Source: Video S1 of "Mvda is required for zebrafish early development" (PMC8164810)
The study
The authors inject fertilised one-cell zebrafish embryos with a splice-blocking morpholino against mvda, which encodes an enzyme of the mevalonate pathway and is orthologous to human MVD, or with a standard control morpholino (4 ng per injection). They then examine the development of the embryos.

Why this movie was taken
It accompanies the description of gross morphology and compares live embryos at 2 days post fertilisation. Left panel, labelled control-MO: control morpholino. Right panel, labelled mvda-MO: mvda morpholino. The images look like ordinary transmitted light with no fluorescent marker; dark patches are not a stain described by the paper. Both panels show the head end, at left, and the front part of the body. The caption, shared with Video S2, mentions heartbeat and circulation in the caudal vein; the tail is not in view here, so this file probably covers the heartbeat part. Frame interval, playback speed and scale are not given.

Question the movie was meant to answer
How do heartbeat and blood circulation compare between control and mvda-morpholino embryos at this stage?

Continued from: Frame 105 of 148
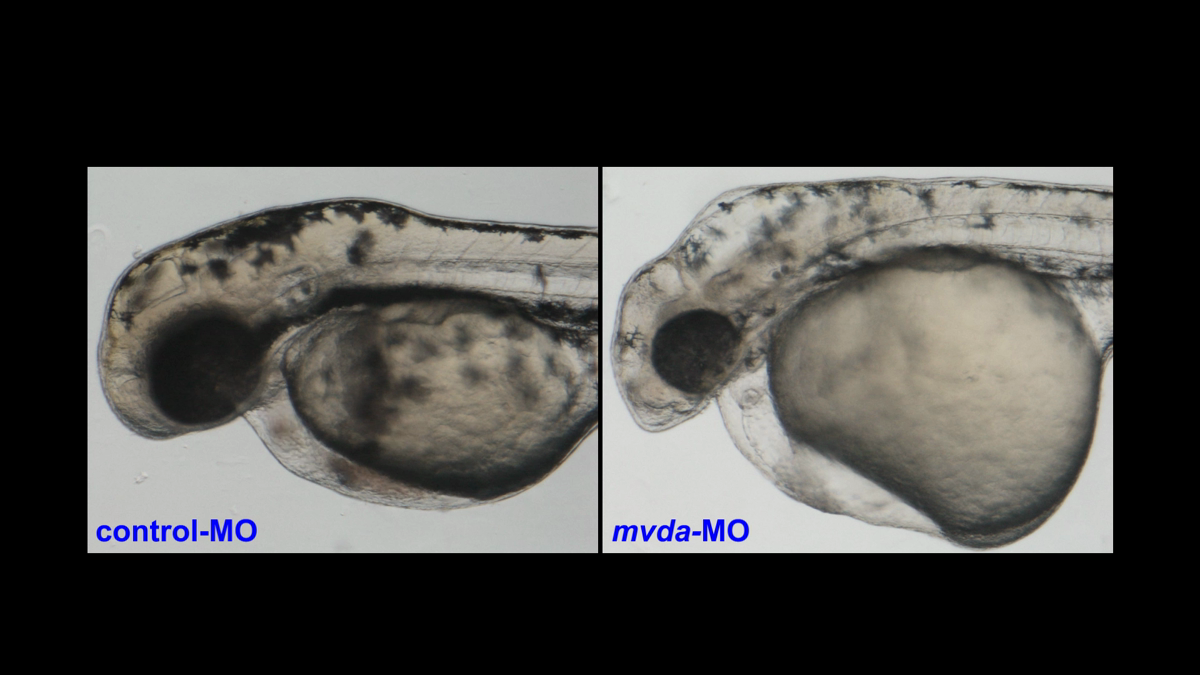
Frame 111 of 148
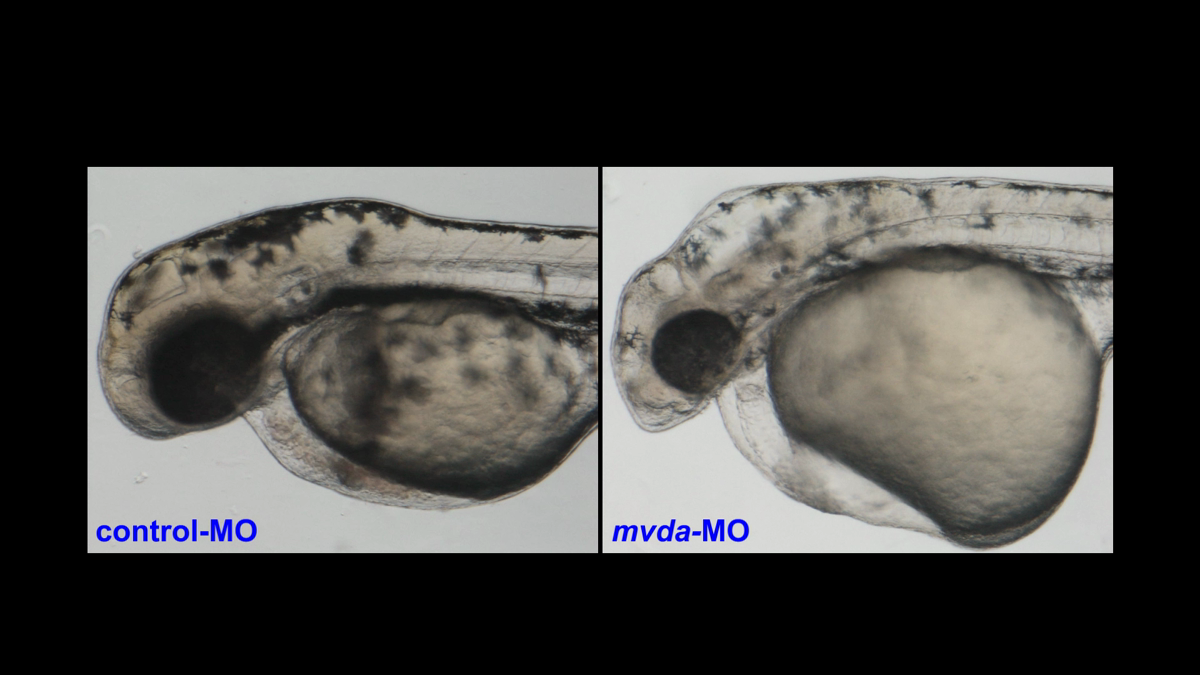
The control heart passes from a filled ventricle through ejection to a new load. Blood starts as a compact patch beneath the head, spreads along the heart and loads it with grainy erythrocytes. The head end then clears to a small, pale ring while tint lies between the yolk-margin wedge and that ring, which supports the atrium filling while the ventricle is contracted. By the end the heart is loaded again. The ring seems to linger only because the recording holds that image, so it shows no pause in the beat.

This ring resembles the mvda morphant's, suggesting that the morphant's ring is an ordinary contracted ventricle. The morphant meanwhile completes about one beat: its ring opens through a long extended wall to a broader, rounded chamber, closes to a ring again, and the yolk-side wall re-extends. Its last shape is also a held image. The heart stays pale and the pericardium swollen. The clearest contrast remains what the chambers carry: many erythrocytes in the control, few or none visible in the morphant.

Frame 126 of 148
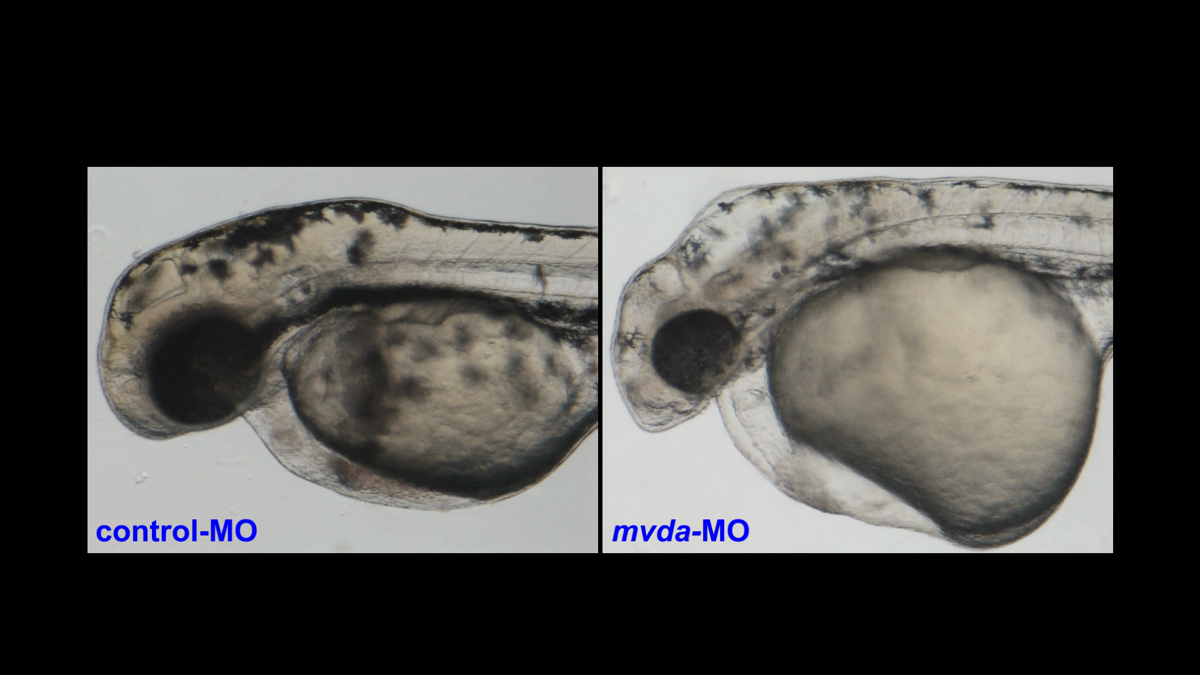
The control heart fills and empties several more times, so forward flow continues. It starts loaded with grainy erythrocytes. The blood then alternates between a load along the whole heart, a small ring below a pale head end, and a blurred compact patch below the head with the yolk-side stretch pale. The compact patch, which also ends the interval, is probably the filled ventricle after the atrium has emptied, because it is as red as the loaded head end; the ring is the emptied one. The yolk-margin wedge stays dense throughout, in keeping with venous return supplying the atrium.

The mvda morphant's heart fills and contracts about five more times at its earlier spacing. The filled chamber looks less rounded than before, which may mean only that the recording now catches a slightly different instant of the beat. No red load builds up in or upstream of it, and its pericardial swelling is unchanged. Its problem is still better described as little visible blood transport than as a stopped heart.

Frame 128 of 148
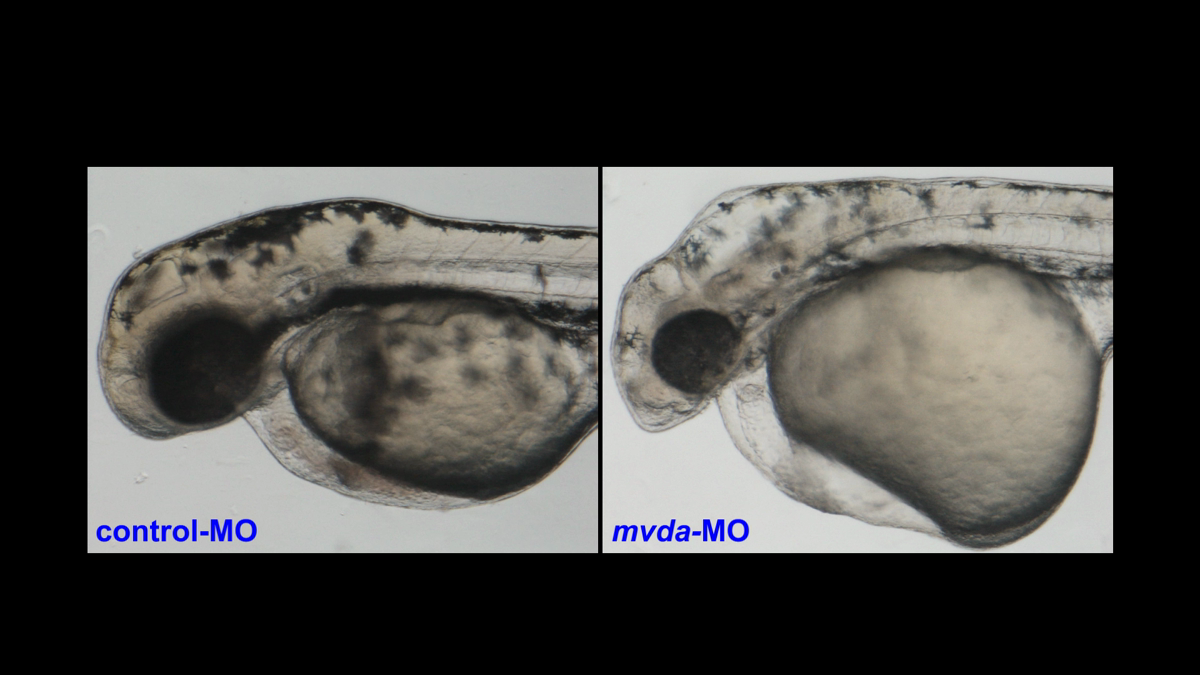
The control atrium refills with blood in this short interval. At the start a compact erythrocyte patch lies below the head with a pale stretch behind it, probably a full ventricle and an empty atrium. One image later, reddish tint fills the stretch between the yolk-margin wedge and the head-end chamber, whose rounded outline still holds blood, and the outer part of the inflow becomes paler. Blood has therefore probably moved from the veins into the relaxing atrium, while the ventricle still holds blood and has not clearly ejected it. The last image is held, so how long this state lasts is unknown.

The mvda morphant's ventricle contracts over the same moment. Its broad, rounded head-end outline tightens to a small, dark shape as the yolk-side wall moves outward, and that wall then extends further toward the head. The atrium is probably refilling as the ventricle contracts, but no red band approaches it from the yolk side. Its missing blood load is thus apparent at the inflow as well as in the ventricle. Few arriving erythrocytes or poor output, which would itself reduce venous return, could both explain that.

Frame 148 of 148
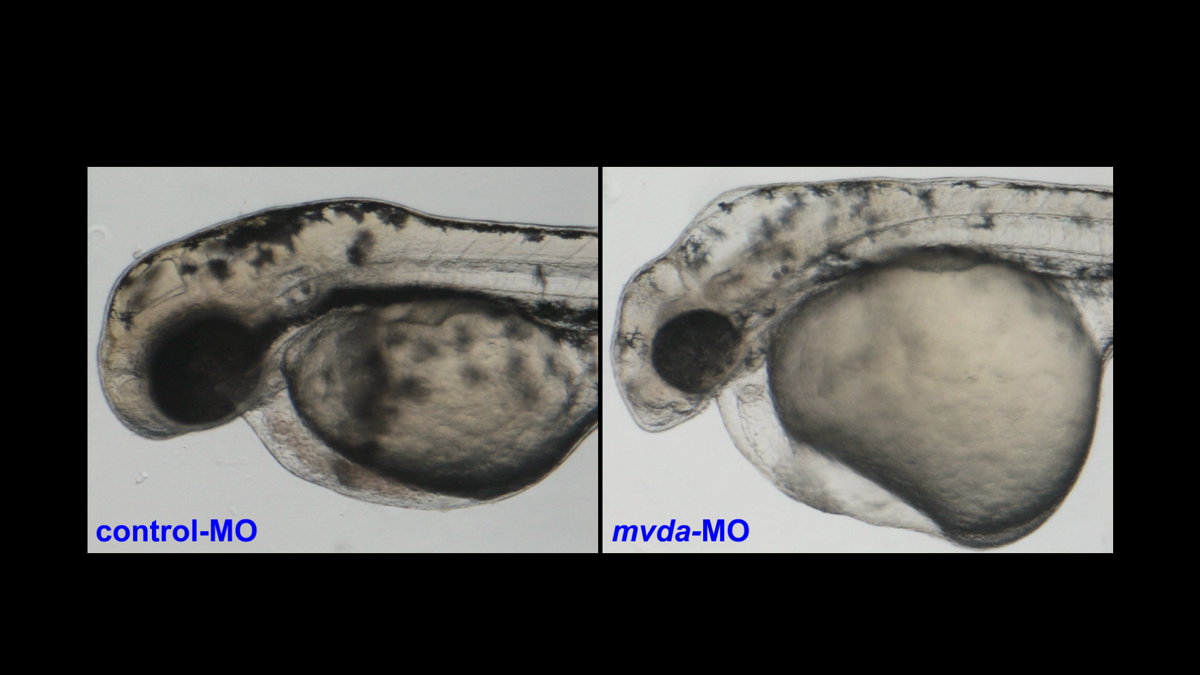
The control heart fills and empties several more times and ends the movie loaded with blood. Grainy erythrocytes along the heart repeatedly give way to a pale head end with a small ring and are back by the next image; at times a compact patch beneath the head shows the ventricle filled and the atrium emptied. The final load is one held image, so its persistence carries no meaning. The yolk-margin wedge persists, so venous return still supplies what the ventricle ejects.

The mvda morphant's heart keeps beating to the end. Its head-end chamber still passes from a rounded outline to a small dark shape to a ring beneath a long extended wall, about five times, and the yolk-side wall moves oppositely. The excursions look slightly smaller than earlier, but the recording now catches different instants of the beat, so weakening cannot be concluded. The heart remains pale within a swollen pericardium, and no blood moves in the visible trunk.

The morphant therefore keeps a rhythmically beating heart without visible blood transport. Weak output would itself reduce venous return, so too few erythrocytes, blood held elsewhere and a weak pump remain inseparable here. Views of the tail vessels would help, and comparing rates needs a known frame interval.

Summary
At two days, the zebrafish heart draws venous blood from the yolk surface into an atrium, and a ventricle nearer the head ejects it. The control does this throughout. Erythrocytes load the heart (frames 25, 107, 111, 146); they gather beneath the head while the yolk-side stretch pales, probably a filled ventricle and emptied atrium (frames 13, 28, 89, 105, 126); and the head end clears to a small ring while tint lies nearer the yolk, probably ventricular contraction with atrial refilling (frames 11, 48, 94, 108). The blood wedge at the yolk margin persists but fluctuates, tending to be reddest when the yolk-side stretch is pale. Trunk vessels below the notochord flicker with passing blood.

The mvda morphant's heart beats just as persistently, from the first frames to the last. A rounded head-end chamber (frames 1, 6, 43, 74) tightens to a ring (frames 4, 48, 86), the yolk-side wall extends along the pericardium (frames 5, 46, 84), and the chamber rounds up again. This loop repeats about every three newly recorded images, so atrium and ventricle probably alternate in a steady rhythm. No red load appears in the chambers or at the inflow, and no blood moves in the visible trunk or over the yolk. The pericardium is swollen from frame 1 and does not visibly change. Real times are unknown.

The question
The movie answers partly. Both hearts beat, but only the control visibly moves blood: compare its loaded and cleared states (frames 107, 108) with the pale chambers of the morphant through a beat (frames 4-6, 43-48). Visible blood transport is therefore strongly reduced or absent in this morphant, in the heart and in the front of the trunk, without cardiac arrest. The morphant shows no obvious pause or block between chambers. Rates and stroke volumes cannot be compared: the frame interval is unknown, each beat spans only two to three distinct images so beats may be aliased, and images are often held, so an apparently lingering phase is not a pause. The caudal vein is out of view. The companion tail recording (Video S2) shows blood streaming in the control tail but none moving in the morphant, which has a still, reddish-brown patch just behind the vent. One embryo per panel, with no rescue shown, also leaves delay and morpholino toxicity possible.

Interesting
1. The morphant's heart contracts but carries no visible erythrocyte load. The still patch in the companion tail recording is probably erythrocytes held where early blood cells collect, so a complete lack of blood cells is unlikely; whether they are too few, trapped by unformed or leaking vessels, or stranded by weak output is open. Imaging *gata1* and *kdrl* reporters through the whole body, with o-dianisidine staining and tracer injection, would separate these.

2. The morphant's heart looks stretched between head and yolk within the oedema. Looping may be incomplete, perhaps through reduced prenylation, or fluid may be pulling it taut. Confidence is low in side view. Ventral imaging of a *myl7* reporter before oedema begins, with geranylgeraniol rescue, would test this.

3. Few melanophores cover the morphant's yolk, although its eye is pigmented, so melanin synthesis is not lost. Neural-crest-derived melanophores may be fewer or migrate poorly; general delay is equally plausible given the small head and bulky yolk. The scarcity is fairly certain. Stage-matched controls, *sox10* and *mitfa* labelling, and mvda mRNA rescue would help.

